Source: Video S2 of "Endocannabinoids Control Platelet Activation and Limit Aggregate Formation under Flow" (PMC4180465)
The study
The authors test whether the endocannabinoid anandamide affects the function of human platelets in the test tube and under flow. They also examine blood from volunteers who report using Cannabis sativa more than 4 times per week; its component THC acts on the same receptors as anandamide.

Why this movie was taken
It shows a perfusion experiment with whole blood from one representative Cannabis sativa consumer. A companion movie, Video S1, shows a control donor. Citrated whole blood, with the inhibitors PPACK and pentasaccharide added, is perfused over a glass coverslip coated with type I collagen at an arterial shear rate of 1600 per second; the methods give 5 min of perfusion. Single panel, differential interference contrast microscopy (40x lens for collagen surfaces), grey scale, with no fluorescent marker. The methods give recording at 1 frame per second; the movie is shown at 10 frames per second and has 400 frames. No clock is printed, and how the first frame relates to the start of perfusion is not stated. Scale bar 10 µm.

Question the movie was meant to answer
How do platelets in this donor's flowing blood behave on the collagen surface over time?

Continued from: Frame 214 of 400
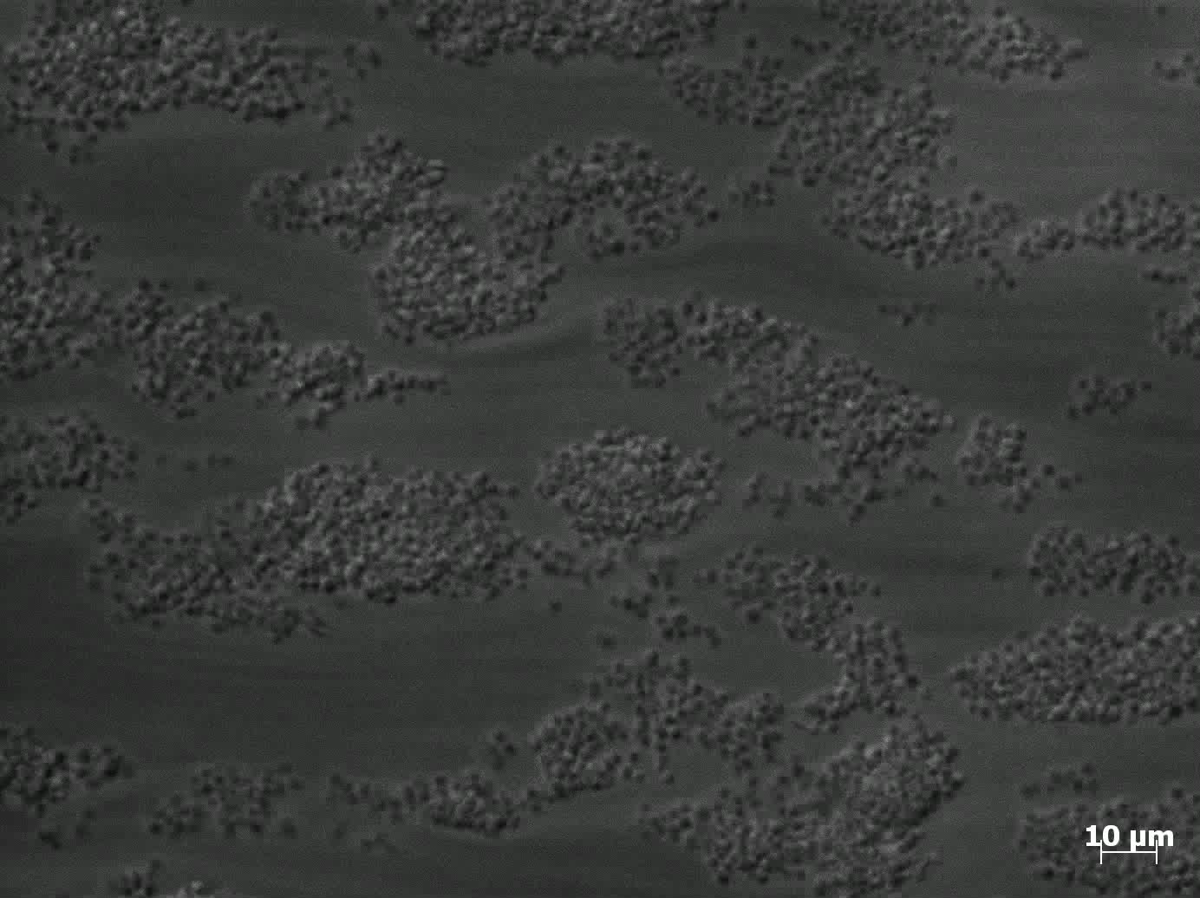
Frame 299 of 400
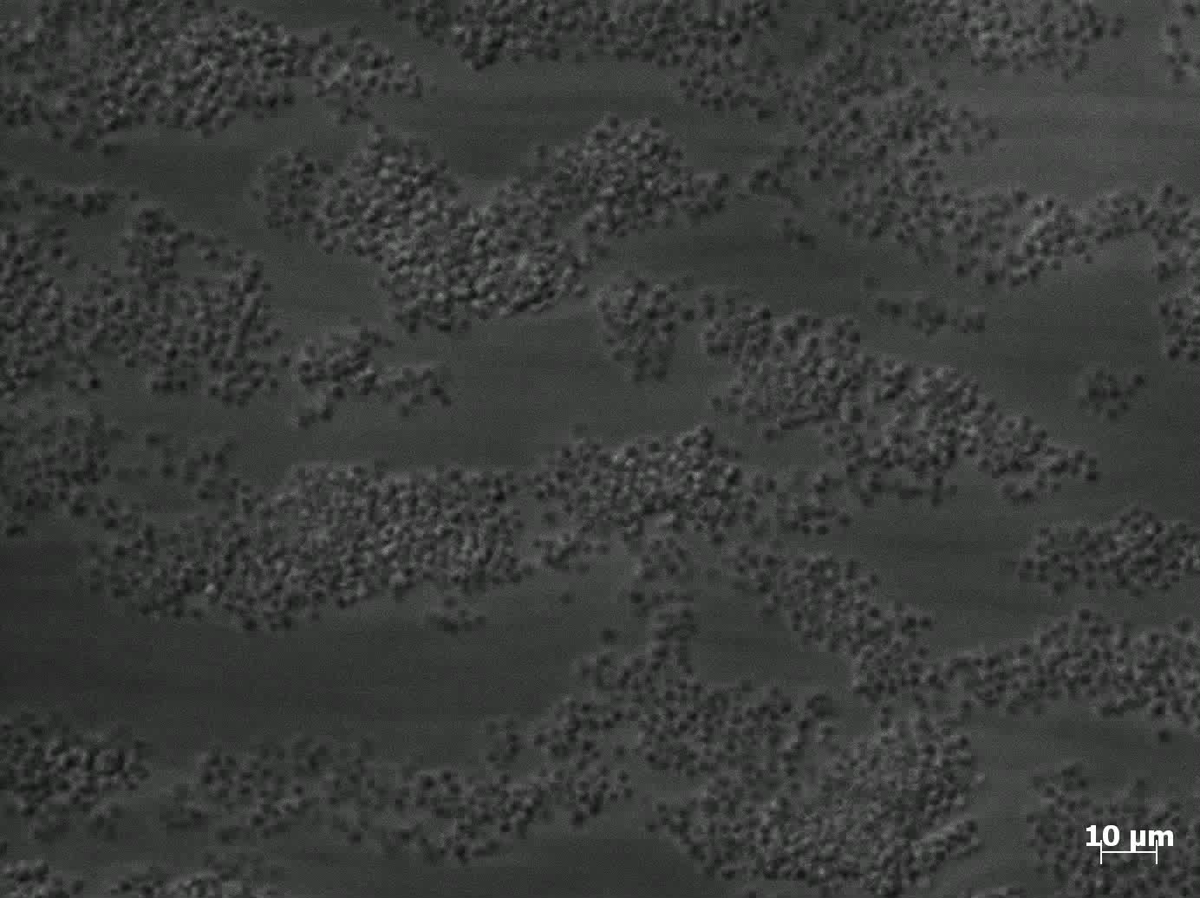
Platelet aggregates are still linking into a network, but this net gain sits on top of continual rearrangement, and binding strength differs from one aggregate to the next. Over about 85 seconds, the arched aggregate that had loosened has fused with its upstream neighbour into one dense mass, so that loosening was temporary. The central island is now almost bridged to the compact aggregate, and the cluster that had split from a tail is again part of the aggregate upstream. Other platelets have closed the gap to the large aggregate downstream.

An upstream aggregate shows the opposite: its small downstream cluster has separated, and in the last twenty seconds its crowded body opened into a lacy layer while platelets gathered along a new side arm. Shear is probably pulling apart weak αIIbβ3 contacts, with some cells leaving and others re-binding nearby.

Dense cores may be stacked, but platelets stay mostly rounded and distinct, and wide collagen lanes remain bare, so lasting thickening is still unproven.

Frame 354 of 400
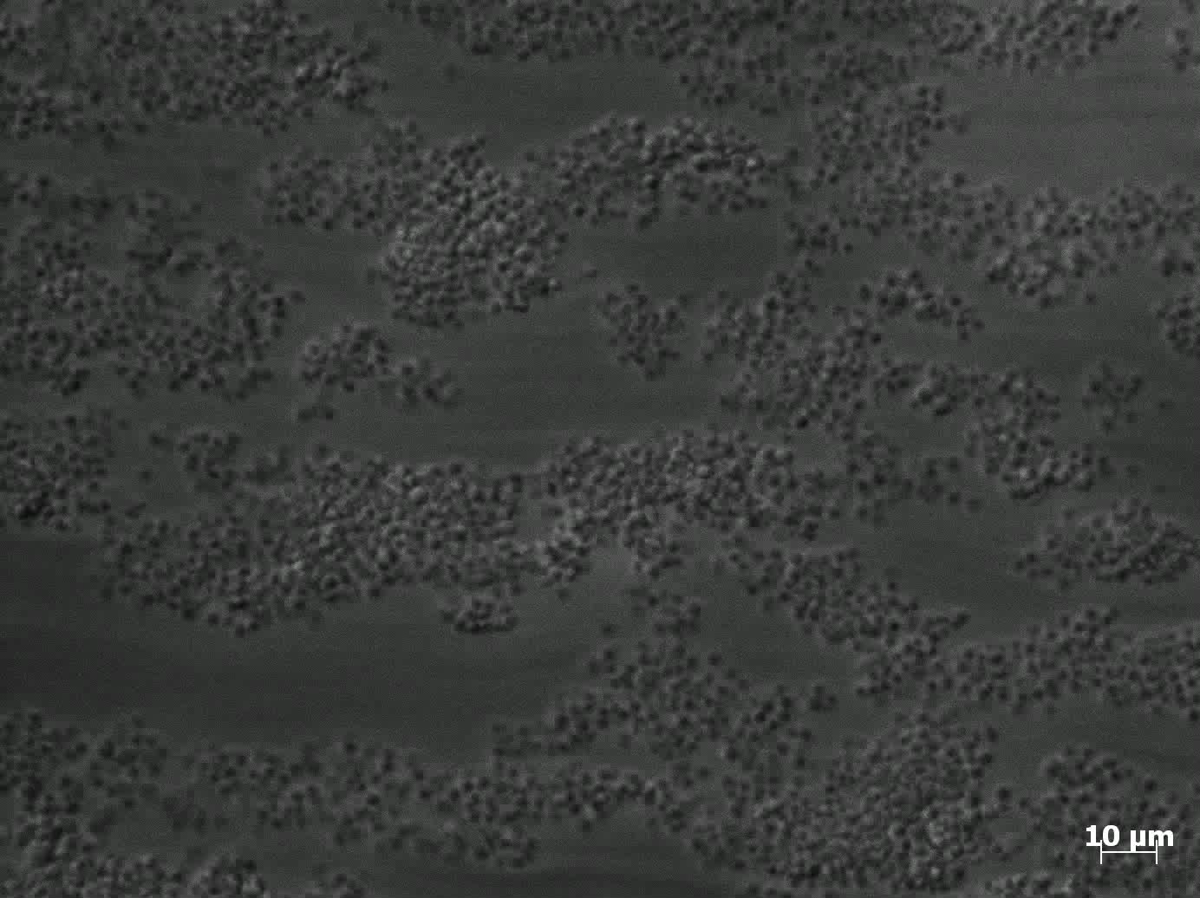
Platelet aggregates are now rearranging almost as much as they grow, so losses and redistribution offset most of the capture. The largest rearrangement began within seconds of frame 299. A limb of perhaps a few tens of platelets swung out from between the arched aggregate and its upstream neighbour, and by about frame 311 it spanned a bare lane to a small cluster downstream. It broke from the arch by frame 320; some cells stayed on the cluster and others trailed on downstream. Cell–cell bonds, probably αIIbβ3, held the limb together briefly, but its attachments gave way under drag.

The fusion seen at frame 299 was therefore reversible: the arched aggregate has drawn out downstream, leaving apparently only a thin link to its upstream neighbour, whose core remains dense. The bridge from the central island to the compact aggregate also opened and closed more than once, and now runs through a raised clump beside a hole. The compact aggregate has extended roughly 10–15 µm downstream. Just beyond it, the long oblique aggregate has opened into two loosely connected groups.

The furthest-upstream aggregate shed its tip and looks looser, although focus has softened slowly. Wide collagen lanes persist, and durable thickening is still not shown; without the control, this instability cannot be attributed to cannabis.

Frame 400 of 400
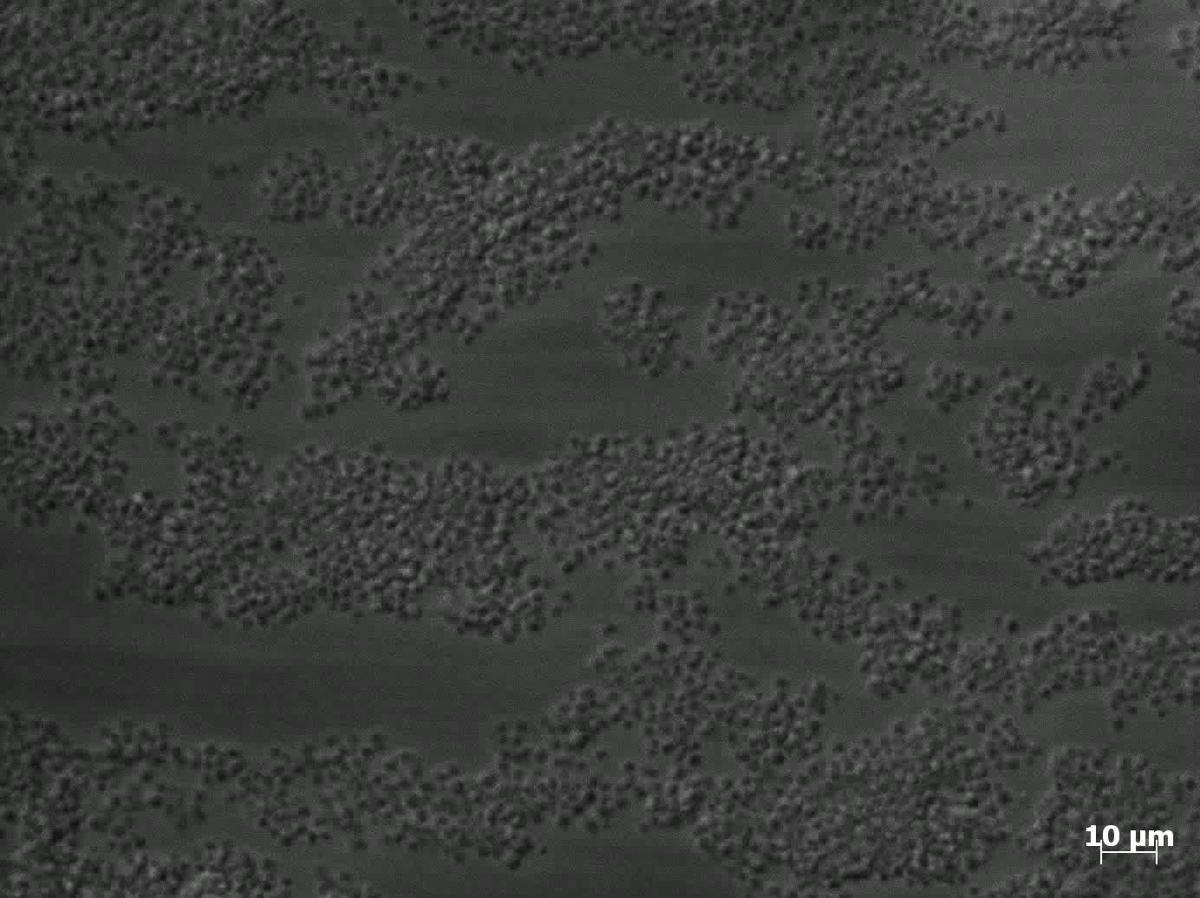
Platelets end the movie joining aggregates into broad sheets, but these 46 seconds are more relinking than growth. Part of the fuller look comes from a sudden refocus near frame 358; after it, the covered area rises by only about 1% of the field. The dense core has a broad link to the arched aggregate again and, through a thin bridge that thickened in the last twenty seconds, joins the small cluster beside it, forming an oblique band about 90 µm long. The central and compact aggregates are now continuous.

The core's strong relief softened after the refocus, as its platelets became more evenly spread, which weakens my frame 354 view that cores simply hold: some raised cells probably slipped sideways and re-bound through αIIbβ3, although new capture could contribute. In contrast, a raised clump in an aggregate near the downstream end has kept strong relief for about forty seconds, so local stacking may last there.

Meanwhile, the aggregate that had opened in the middle now has a clear gap, and a small cluster has separated upstream of the core. Overall, this donor's platelets adhere and aggregate extensively, but they build wide, shifting, mostly shallow-looking aggregates with bare lanes between them; only the control can show whether that differs.

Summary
Platelets from this donor's flowing blood adhere to collagen and recruit others into aggregates, shifting as they grow. In other work, von Willebrand factor–GPIb tethers catch platelets, collagen signalling activates them, and αIIbβ3 links them. None of these molecules is imaged here.

At a nominal 1 s per frame, islands already exist at frame 1. To frame 21, platelets creep, detach and re-gather, and one new aggregate splits into two. By frame 80, its halves have fused, a platelet that first slid and then stopped has seeded a cluster, and a clump has shifted within the largest island. By frame 155, another clump has slid downstream and re-bound. From frame 214 to 299, aggregates fill and link, while one upstream aggregate opens into a lacy layer. Between frames 301 and 320 a limb of platelets swings out of a fused mass and breaks. To frame 400, links open and re-form. Coverage rises from about a fifth of the surface to about three-fifths, fastest in the first half and little after frame 300.

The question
This donor's platelets adhere, recruit and aggregate, but their contacts remain partly reversible. Frames 1, 80, 155 and 299 show the growth; frames 6–16 show single-cell turnover; frames 48–66, 137–155 and 301–320 show groups sliding or breaking. Most platelets stay rounded and distinct, and several raised cores flatten, so the aggregates appear wide and shallow, although DIC does not measure height.

Control Video S1 looks different. From sparser islands, its aggregates lose single-cell detail and become bright, blurred domes within about 120 frames; red cells lodge against them from about frame 72, and flow bends around them. By frame 241 over a third of that field has brightened by half or more, against about 0.1% here by frame 391. Thickening therefore looks much weaker in this donor. With one donor each, unknown start times and uneven lighting, the two movies cannot show that cannabis is the cause. In other work on collagen, without fibrin, blocking ADP or thromboxane signalling destabilises multilayered aggregates (PMC8745592), so weak feedback is one possible explanation. Nominal recording time exceeds the stated 5 min, so rates are approximate.

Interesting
1. Bound platelets repeatedly move as groups (frames 48–66, 137–155, 301–320). Cell–cell bonds may then outlast bonds to the layer beneath. I am confident of the movement, not of the cause. Partial αIIbβ3 or GPIb blockade with confocal tracking could test it.

2. Some flow-aligned lanes stay largely bare, notably one alongside the central aggregate (frames 1–400). The collagen may be patchy, or aggregates may divert platelets. I am confident of persistence, unsure why. Labelled collagen and von Willebrand factor, or reversed flow, would separate these.

3. In the kymograph, platelet traces at one edge of the aggregate that becomes the dense core shift across the flow by roughly 5 µm between frames 180 and 300. About 1.5 µm of this is shared by the whole field. Actomyosin might be compacting the aggregate despite thrombin blockade, but an oblique row sliding past the line would look similar. My confidence is low. Two-dimensional tracking with and without blebbistatin would test it.

